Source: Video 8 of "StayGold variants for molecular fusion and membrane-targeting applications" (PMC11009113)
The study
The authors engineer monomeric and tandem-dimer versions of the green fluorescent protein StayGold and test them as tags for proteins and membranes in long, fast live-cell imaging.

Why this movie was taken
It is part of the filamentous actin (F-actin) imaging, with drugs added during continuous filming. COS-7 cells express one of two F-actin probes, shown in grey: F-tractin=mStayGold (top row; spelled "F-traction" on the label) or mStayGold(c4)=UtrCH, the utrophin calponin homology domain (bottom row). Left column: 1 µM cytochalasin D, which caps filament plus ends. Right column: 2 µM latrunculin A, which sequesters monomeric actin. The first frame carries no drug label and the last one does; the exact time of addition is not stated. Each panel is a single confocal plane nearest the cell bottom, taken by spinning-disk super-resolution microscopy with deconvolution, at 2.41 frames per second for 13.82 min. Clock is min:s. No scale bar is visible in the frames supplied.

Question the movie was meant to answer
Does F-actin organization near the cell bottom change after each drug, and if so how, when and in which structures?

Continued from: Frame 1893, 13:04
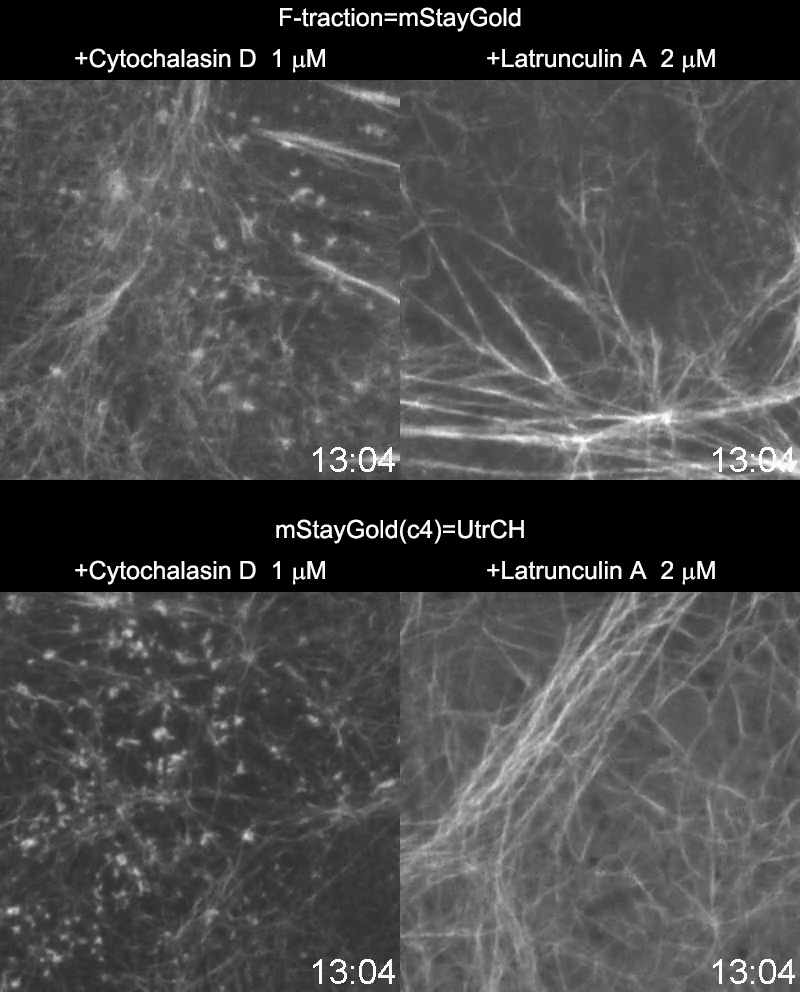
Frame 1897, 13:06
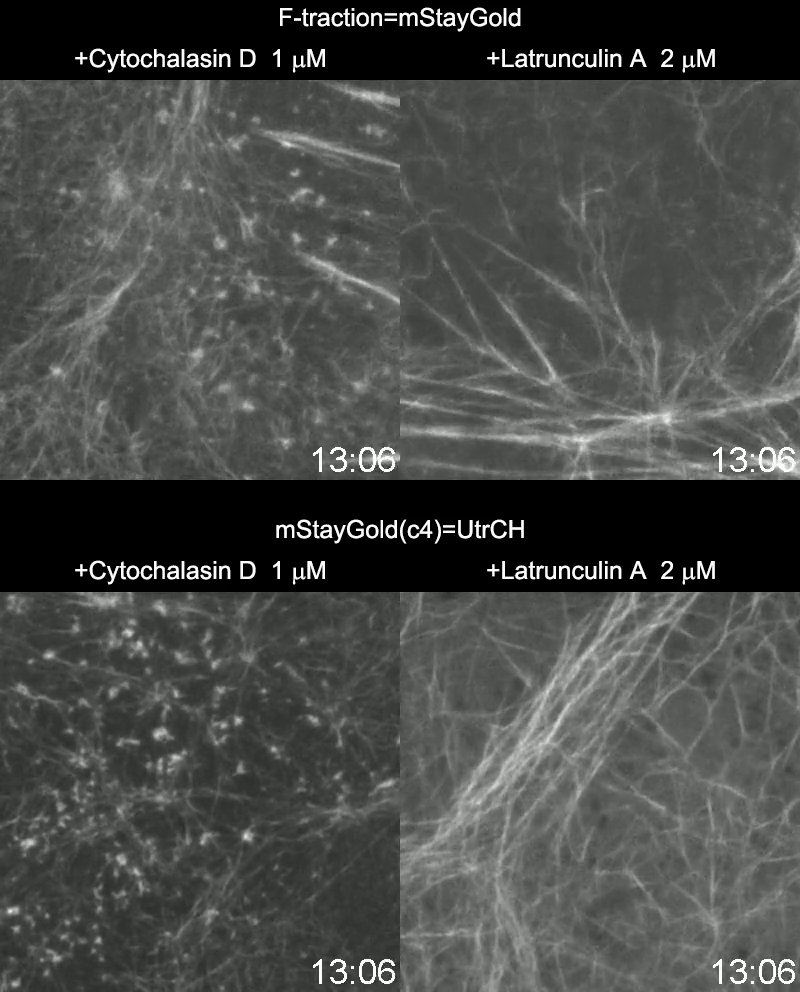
The actin does not measurably reorganise in any of the four cells over these two seconds, so the local failures in the latrunculin-treated F-tractin cell are not spreading as a rapid collapse. The wavy strand is still there near the suspected break on the fan's flank, and the neighbouring bundles run straight into both basal nodes without recoiling. If a link was severed, the load is probably still shared by the other anchored bundles. Thick bundles and fine strands fade together here, which fits focus or brightness flicker better than depolymerisation.

The latrunculin-treated UtrCH cell keeps its splayed cable, radiating node and the short strand below the cable. Under cytochalasin, the UtrCH clumps and F-tractin stress fibres match one-to-one. The focus beside the F-tractin fan stays spread, and no weaker relative to its neighbours, so it has loosened without yet disappearing.

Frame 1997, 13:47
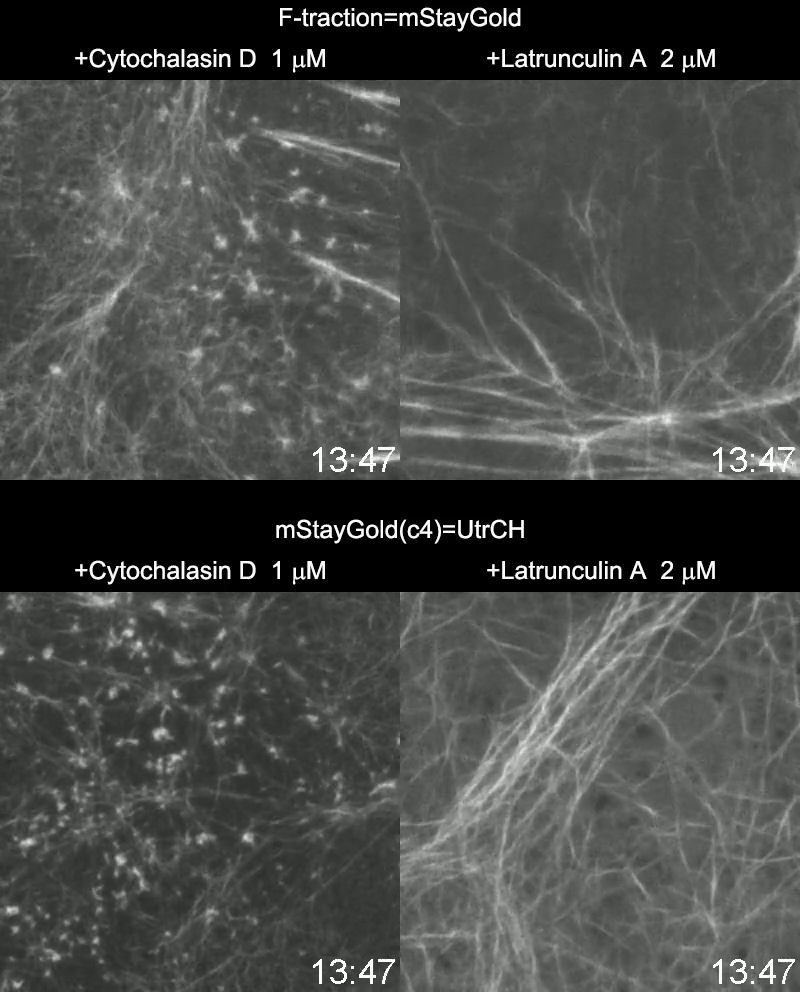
Latrunculin keeps dismantling the F-tractin cell's network, and its radial bundles are now affected as well as the mesh. The arc's outer end withdraws toward the fan, the outermost strand shortens, and by 13:34-13:47 some formerly straight bundles look thinner and slightly bent. The hooked node above the fan also loses its side branch. Unreplaced subunit loss or severing could shorten these bundles and relax their tension; overall dimming contributes to the fainter look but not to the changed shapes. Both basal nodes and the thick bundles through them persist, probably still anchored. In the UtrCH cell, the radiating node loses spokes and the neighbouring mesh rearranges, while the cable survives.

Under cytochalasin, stress fibres and most UtrCH clumps stay in place, although a star-shaped UtrCH node loses definition. The focus beside the F-tractin fan regains a compact core with short arms and its former strength relative to its neighbours, so its spreading was reversible: this actin loosens and regathers, whether by contraction or by local nucleation.

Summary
The COS-7 basal cortex holds its form while its filaments turn over: monomers add mainly at plus ends, older filaments are severed and depolymerise, and crosslinkers and myosin II maintain bundles. Before the drug labels (00:00-02:59), the mesh exchanged extensively within about 100 s and foci came and went, while stress fibres barely moved.

After the labels appeared at 03:00, all four fields slid rigidly for about 15 s, which fits medium being added then. In the cytochalasin F-tractin cell, curled fragments and foci built up from about 03:52 and turnover slowed. Puncta filled the UtrCH cell from about 05:38, more than doubled by 09:40, then stayed nearly in place. The F-tractin cell gained foci but kept its anchored stress fibres.

Latrunculin acted later. The UtrCH cell kept its foci until about 08:00 and lost nearly all by 09:25, as haze rose from about 08:50 to about 13:00; its ring was lost, its mesh became sparse and its splayed cable survived. The F-tractin mesh kept its contrast relative to the bundles until about 10:15, then lost about 60% of it. By 13:47 mainly bundles and basal nodes remained, some shortened or bent.

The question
Yes: F-actin near the cell bottom changes after each drug, and differently. Cytochalasin D slows turnover and gathers mesh actin into lasting foci, clearest in the UtrCH cell (04:45 versus 09:37 and 13:47). Latrunculin A removes foci and fine filaments without lasting clumps, and without clearly slowing remodelling, clearest in the F-tractin cell (09:37, 11:46, 13:47). Thick bundles resist both longest.

The movie answers which structures change clearly, and when reasonably well. Cytochalasin effects appear one to three minutes after the labels; clear latrunculin losses take five (UtrCH foci) to seven minutes (F-tractin mesh). A gap beside the F-tractin fan at 04:10 could still be ordinary remodelling. The slide supports addition near 03:00 but does not prove it. With one cell per condition, no vehicle control and one focal plane, drug causation and differences between probes are not established.

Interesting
1. Cytochalasin makes the UtrCH network nearly static: over 101 s its pattern correlation rises from about 0.53 before drug to 0.8 after 08:00, while both latrunculin meshes stay near 0.3 until the F-tractin mesh clears. Yet one F-tractin focus kept gathering and loosening (09:45-13:47). Most clumps may be tethered, slowly exchanging aggregates. Immobility is secure; mechanism is not. Test with photobleaching of labelled actin, endocytic markers and myosin inhibition.

2. Under latrunculin, the UtrCH cell keeps many more mesh strands than the F-tractin cell at 13:47. UtrCH might stabilise filaments; F-tractin itself can bundle actin at high expression [PMC11809415]. Starting architecture or expression could also explain this; confidence is low. Compare many cells matched for expression, using phalloidin after fixation.

3. Haze between strands rises evenly across the latrunculin UtrCH cell, just as its foci vanish, but in no other cell. Latrunculin may release probe into the cytosol as polymer disappears, with organelles showing as round dark areas. In the cytochalasin UtrCH cell the background instead falls slowly from the first minute, before drug, so that decline is probably bleaching. Confidence is high for the rise and moderate for its cause, since cell thickening or focus also alters haze. Test with z-stacks, organelle markers and fluorescence correlation spectroscopy of free probe.

